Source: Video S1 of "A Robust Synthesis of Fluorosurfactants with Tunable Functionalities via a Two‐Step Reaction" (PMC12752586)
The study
The authors make fluorosurfactants, molecules that stabilise water droplets in fluorinated oil, and test the droplets for stability, for compatibility with living cells and for other uses.

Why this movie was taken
It is part of the biocompatibility tests. Commercial yeast (Angel Yeast; strain not given) in YPD growth medium with 15% OptiPrep, added to prevent cell aggregation, was enclosed in droplets by a flow-focusing microfluidic chip. The large circles are the water-in-oil droplets; the oil between them is Novec HFE 7500 with 5.0 mM fluorosurfactant. Three surfactants were tested; which one is shown here is not stated. The droplets were sealed in a PMMA cell and observed under ambient conditions. The view is a single bright-field panel with no fluorescent marker. Printed labels read 0 h in the first frame and 24 h in the last, with "Speed: 60 ×"; the frame interval is not given, and it is unsure whether filming was continuous. Scale bar 50 µm.

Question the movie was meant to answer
What do yeast cells enclosed in these droplets do over 24 h, and how do they behave relative to the droplet edge?

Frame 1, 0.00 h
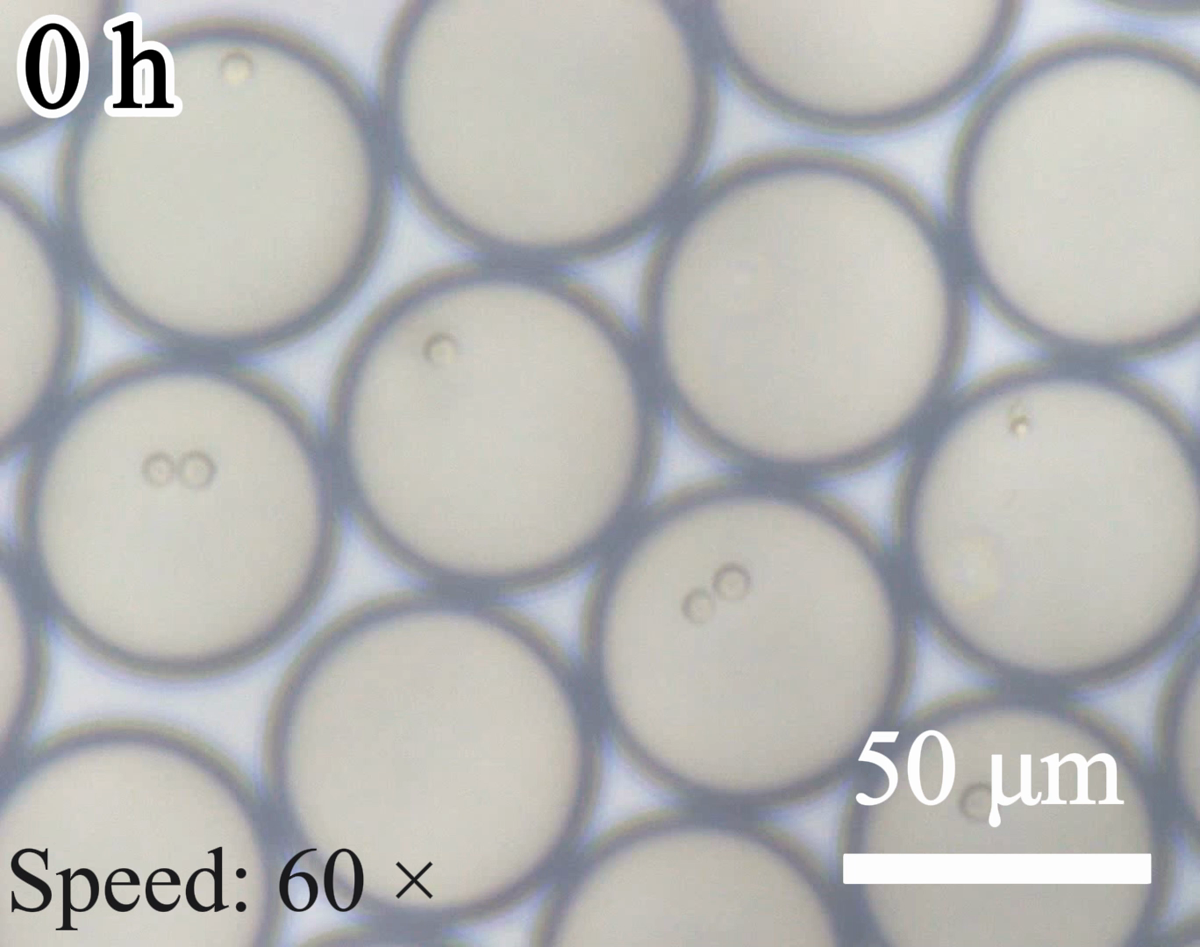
Each aqueous droplet is a closed culture chamber of roughly 65 pL, about 50 µm across, holding budding yeast in YPD. A yeast cell normally imports sugar, ferments or respires it, and enlarges a bud that separates as a daughter; in rich medium near 30 °C this takes about 1.5–2 h, and longer at cooler ambient temperatures. Here the founders have a fixed nutrient stock, and their wastes stay in the droplet unless they cross into the oil. Fluorinated oils generally dissolve oxygen and CO2 well, so gas exchange probably continues. Surfactant at the interface keeps neighbouring droplets from fusing. The experiment asks whether cells can proliferate beside that layer without being poisoned, sticking to it or breaching it.

At 0 h the population is at its founding stage. Several droplets hold one or two rounded cells, about 5–6 µm wide, and others appear empty, as expected from random, dilute encapsulation. Two droplets contain touching pairs of near-equal cells, either mothers with large buds or separate cells in contact; one frame cannot tell. The cells lie inside the droplet outline in projection, though their depth is unknown, so contact with the curved interface above or below cannot be excluded. The droplets are round and intact. Viability is still untested.

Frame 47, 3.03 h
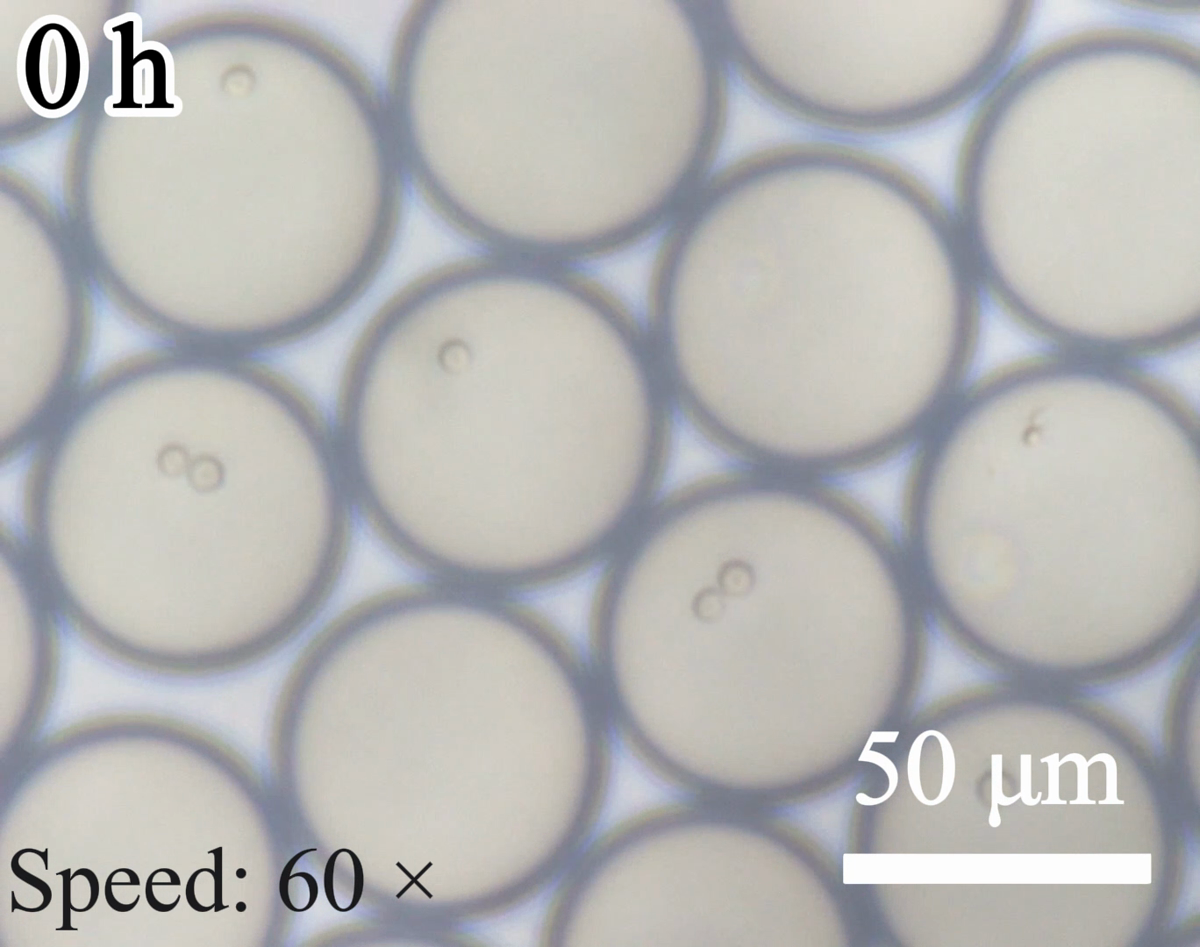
The yeast are drifting and tumbling passively, with no visible budding, enlargement or division. The printed clock still reads 0 h, so this is probably a short starting clip rather than three hours of culture, and the lack of growth says nothing about toxicity or a lag phase.

Budding yeast have no flagella, so the motion probably comes from Brownian jostling, weak flow inside the droplets and sinking. OptiPrep raises the medium's density and should slow the cells' sinking. The touching pair in the left-hand droplet rocks back and forth, while the pair in the lower central droplet stays close to its starting orientation. Both remain paired, which fits a mother with a large bud or two adhering cells. The first pair's projected spacing varies between about 5.5 and 7 µm, however, so tilting in depth or loose contact remains possible.

The upper single cell starts with its edge only about 2 µm inside the visible droplet rim and moves about 3.5 µm inward, and the central single cell moves inward by about 2 µm. A cell that leaves the neighbourhood of the rim is not firmly attached to the surfactant-coated interface there. No cells cross it, and the droplets stay intact.

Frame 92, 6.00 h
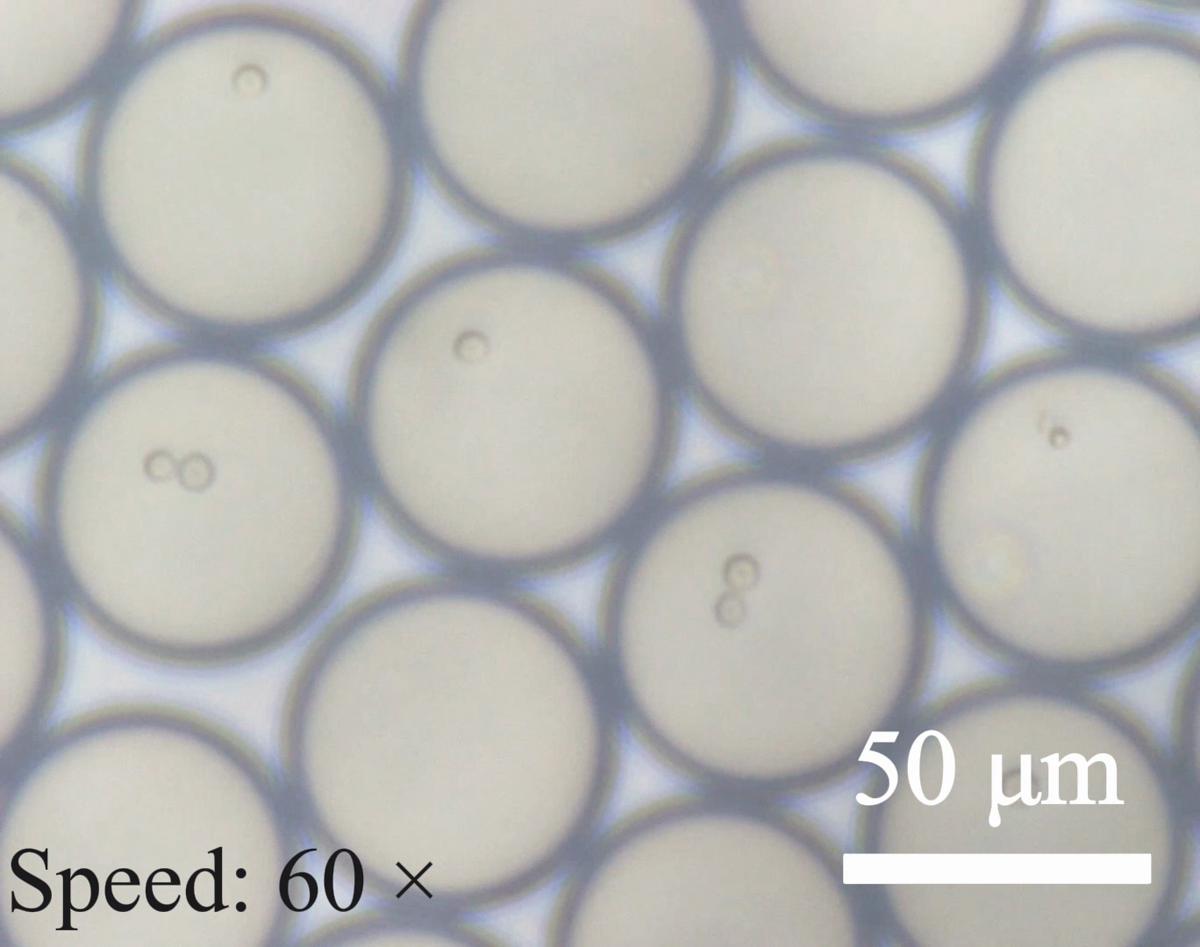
The yeast are still being moved passively, with no new bud, cell or measurable enlargement. The printed clock still reads 0 h, so too little culture time has passed to judge growth.

The lower central pair, which held its orientation earlier, now turns about 30°, mostly in the second half of the interval and with a partial swing back, while its spacing stays near 6 µm. The left-hand pair keeps rocking and drifts about 4 µm within its droplet. Back-and-forth turning fits rotational Brownian motion, which should rotate a yeast doublet this far in roughly a minute in watery medium, though weak flow may contribute. The steady spacing strengthens the case for a mother still joined to a large bud, or firmly stuck cells.

The free turning argues against either pair being pinned to the surfactant layer. Most visible cells still lie toward the same side of their droplets, but over the whole 0 h clip both single cells and both pairs have moved nearer their droplet centres, the upper cell from about 19 to 15 µm. Shared inward drift probably means that cells moved to one side by handling or tilt are slowly sinking along the curved droplet floor toward its lowest point, though flow could do the same. The droplets keep their cells and do not merge.

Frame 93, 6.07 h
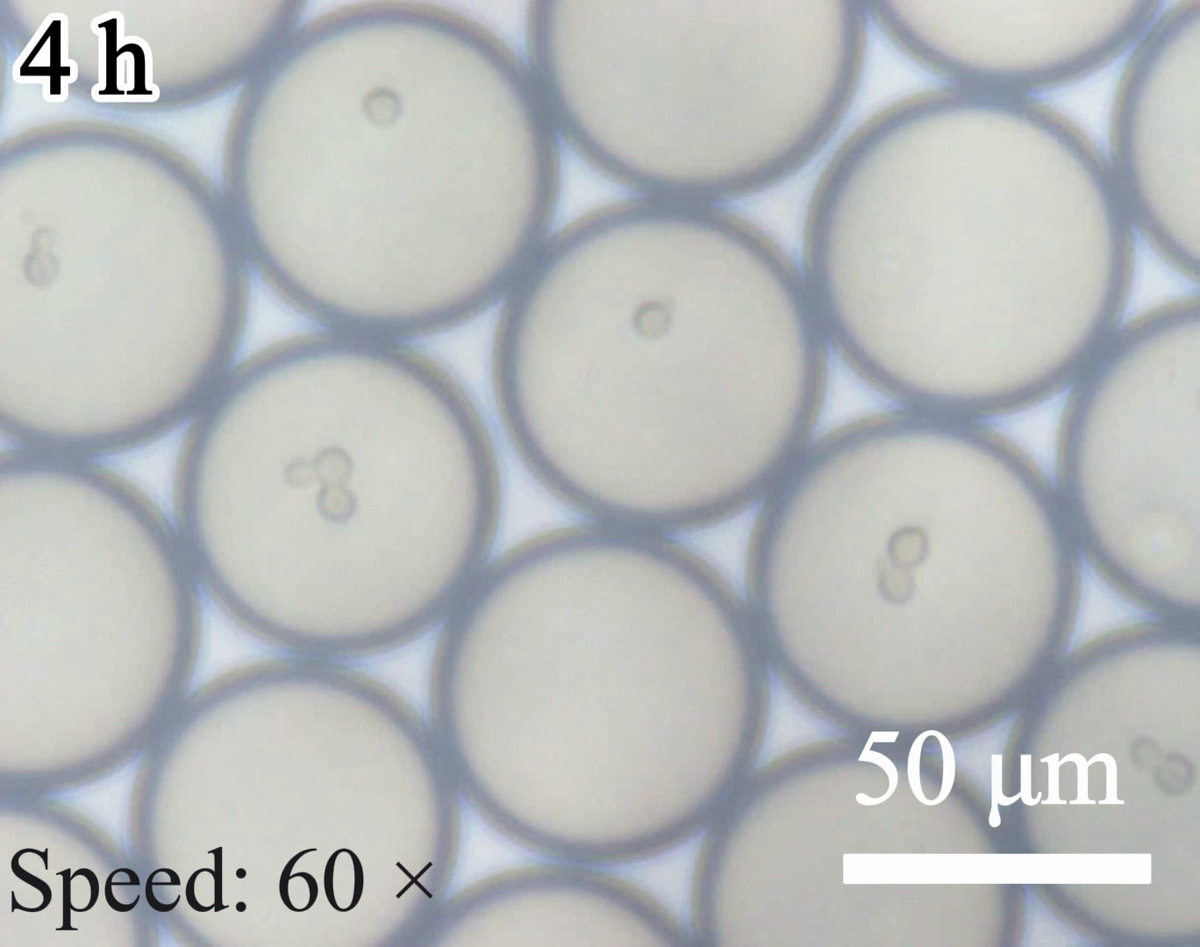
Some founder yeast have begun to proliferate in their droplets. The printed clock has jumped to 4 h, and the neighbouring droplets keep the same pattern, so the same cells can be matched across the cut. The left-hand pair now carries a third lobe, about 4 µm wide, on one cell: most likely a bud grown during the unseen hours. The single founder in the lower-right droplet is now a large cell with a smaller one attached. The central single cell shows a small nub on one side, and the lower central pair has a small bulge where its cells meet, both possibly young buds.

This is the first evidence that cells can grow while enclosed by this surfactant. Bud growth requires polarised secretion and wall synthesis, so at least two founders are metabolically active. The upper single cell still looks unbudded. It may be in a longer lag, dead, or hiding a bud along the viewing axis. Budding within 4 h, with no founder yet having more than one clear bud, suggests lag plus slow ambient growth, though no unencapsulated control is shown.

The left-hand lobes touch, but one frame cannot tell which are joined by a mother–daughter neck. They lie away from the visible droplet rim.

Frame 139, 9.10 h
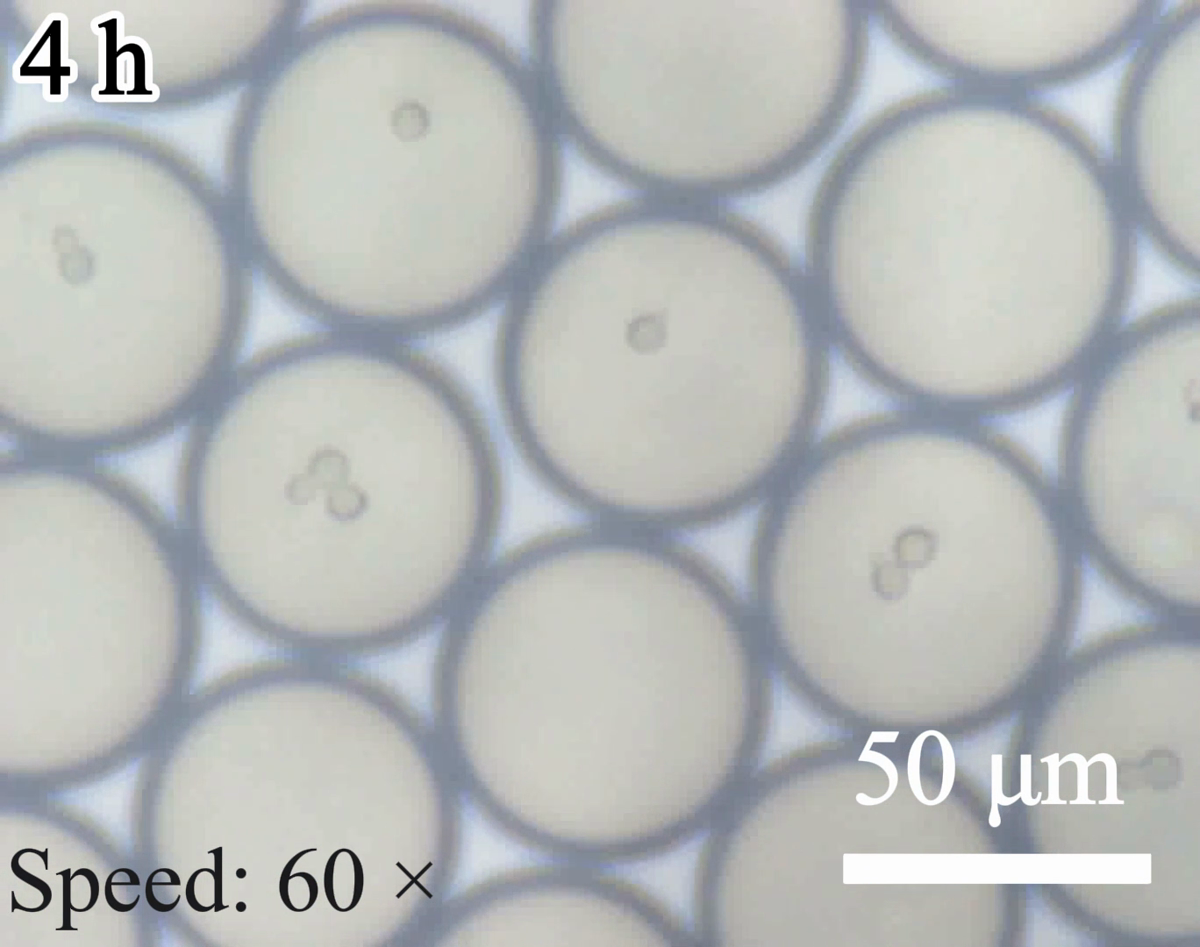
The yeast are tumbling again under an unchanged 4 h clock, so this is another short clip with no measurable growth, but the motion shows which cells are joined. In the left-hand trio, the lower cell moves away until a clear gap opens (centres about 6 to 8 µm apart), then drifts back into contact. The small lobe stays attached to its partner throughout, as a bud still joined to its mother should. The founders are therefore now separate cells, or at most loosely adhering ones.

The central single cell keeps its small nub while it drifts about 2 µm toward the droplet centre, which supports a young bud over a chance shadow. The upper single cell shows no bud and drifts about 4 µm. In the far-left droplet, a large cell and its smaller lobe turn together, consistent with a mother and bud, and the lower-right pair also turns as a unit. This mobility argues against firm attachment to the surfactant layer, and no visible cell crosses it.

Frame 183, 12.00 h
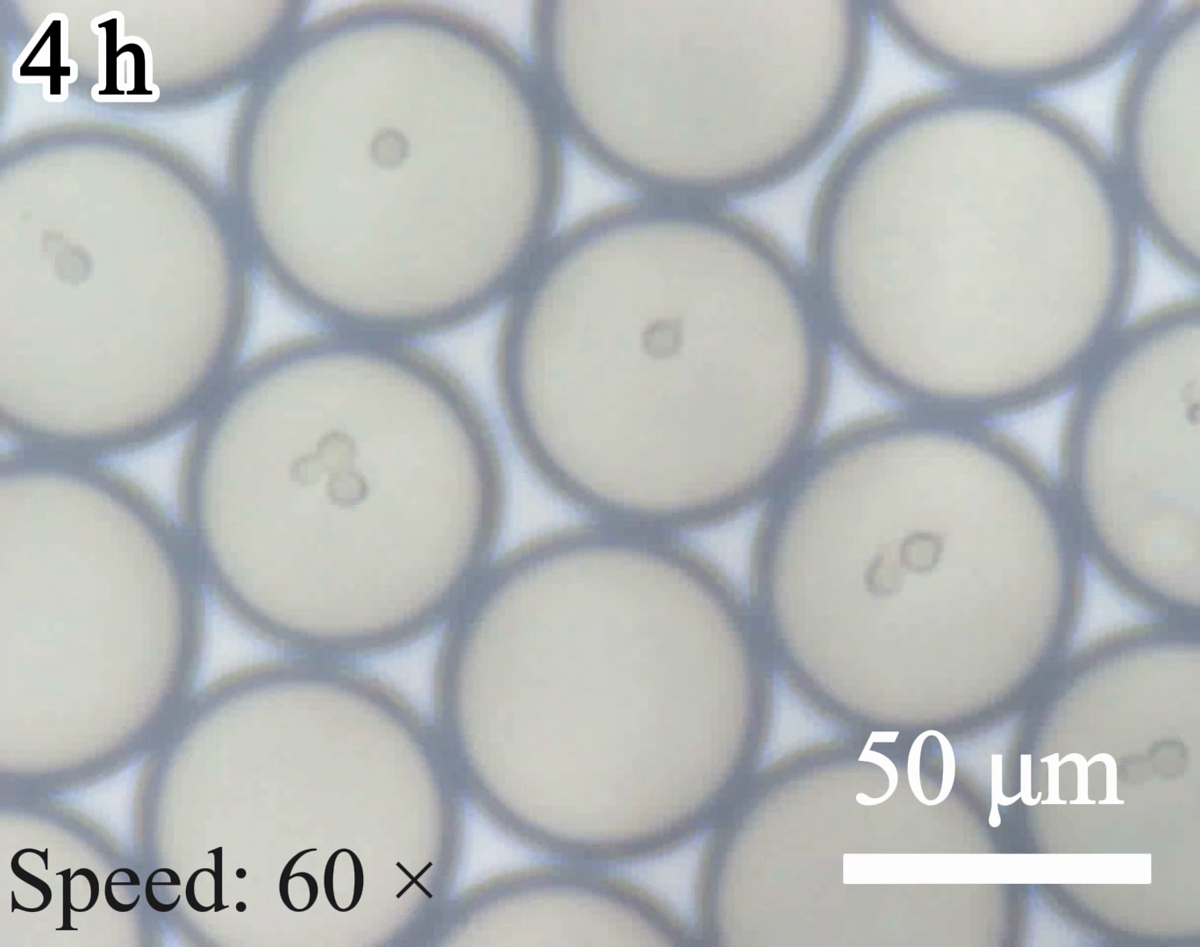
The yeast in the lower central droplet now show themselves to be two separate cells, each probably starting its own bud. Their centres move from about 6.5 to 8.5 µm apart, opening a clear gap, and then drift back almost into contact. This corrects my case for a mother joined to a large bud or firmly stuck cells: at most they adhere loosely by 4 h. The left cell keeps a small nub, which explains the earlier bulge between the two, and the right cell shows a fainter one.

The central single cell's nub also recurs on the same side, strengthening the case for a young bud. Small buds normally mark cells that have passed Start, the commitment to divide, so several founders probably have left lag. The upper cell still looks unbudded and drifts about 6 µm, to within about 3 µm of its droplet's centre; the central cell ends about 4 µm from its own. Ending over the middle fits cells sinking to the lowest point of the curved droplet floor, where they may rest near the interface in depth.

The clock stays at 4 h, so these buds are being revealed by tumbling rather than seen growing. The cells remain mobile inside intact droplets.

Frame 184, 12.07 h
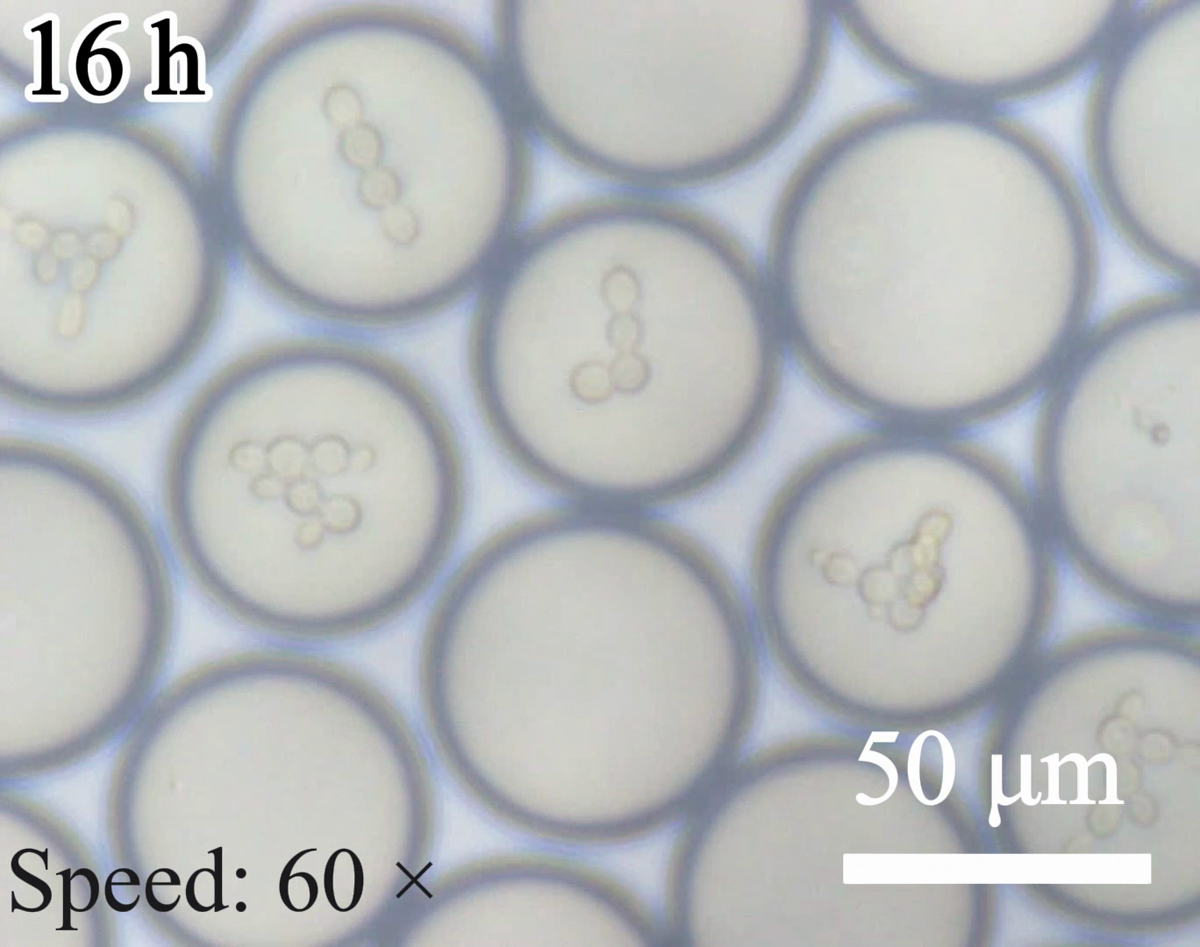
The yeast in all six clearly occupied droplets have multiplied during the unseen 12 h to the printed 16 h. The central budded founder is now four cells, the upper cell is a chain of four, the left droplet holds about eight cells and buds and the lower central droplet about ten. About two doublings in 16 h averages 7–8 h per generation, or about 6 h if the first 4 h were mostly lag; that is slower than the 3.5–4 h reported for yeast in larger droplets in the same oil [PMC11356446]. The upper founder was viable, not dead. A small dark body in the right-edge droplet shows no growth; it may be a dead cell or debris.

Daughters now stay in chains and branches, probably because septum digestion is incomplete, with some elongated tip cells. These clusters lie clear of the visible rim, and empty neighbours remain empty.

Droplets with four cells have narrowed by 6–8% and those with larger families by 10–11%, while empty ones change by 1% or less, so neither magnification nor uniform evaporation explains it. Graded shrinkage probably reflects metabolism: yeast consuming sugar lower their droplet's osmolarity, and water crosses fluorinated oil to balance osmotic differences [PMC4735829]. The neighbouring empty droplets have not swollen, however, so where the water went is not shown.

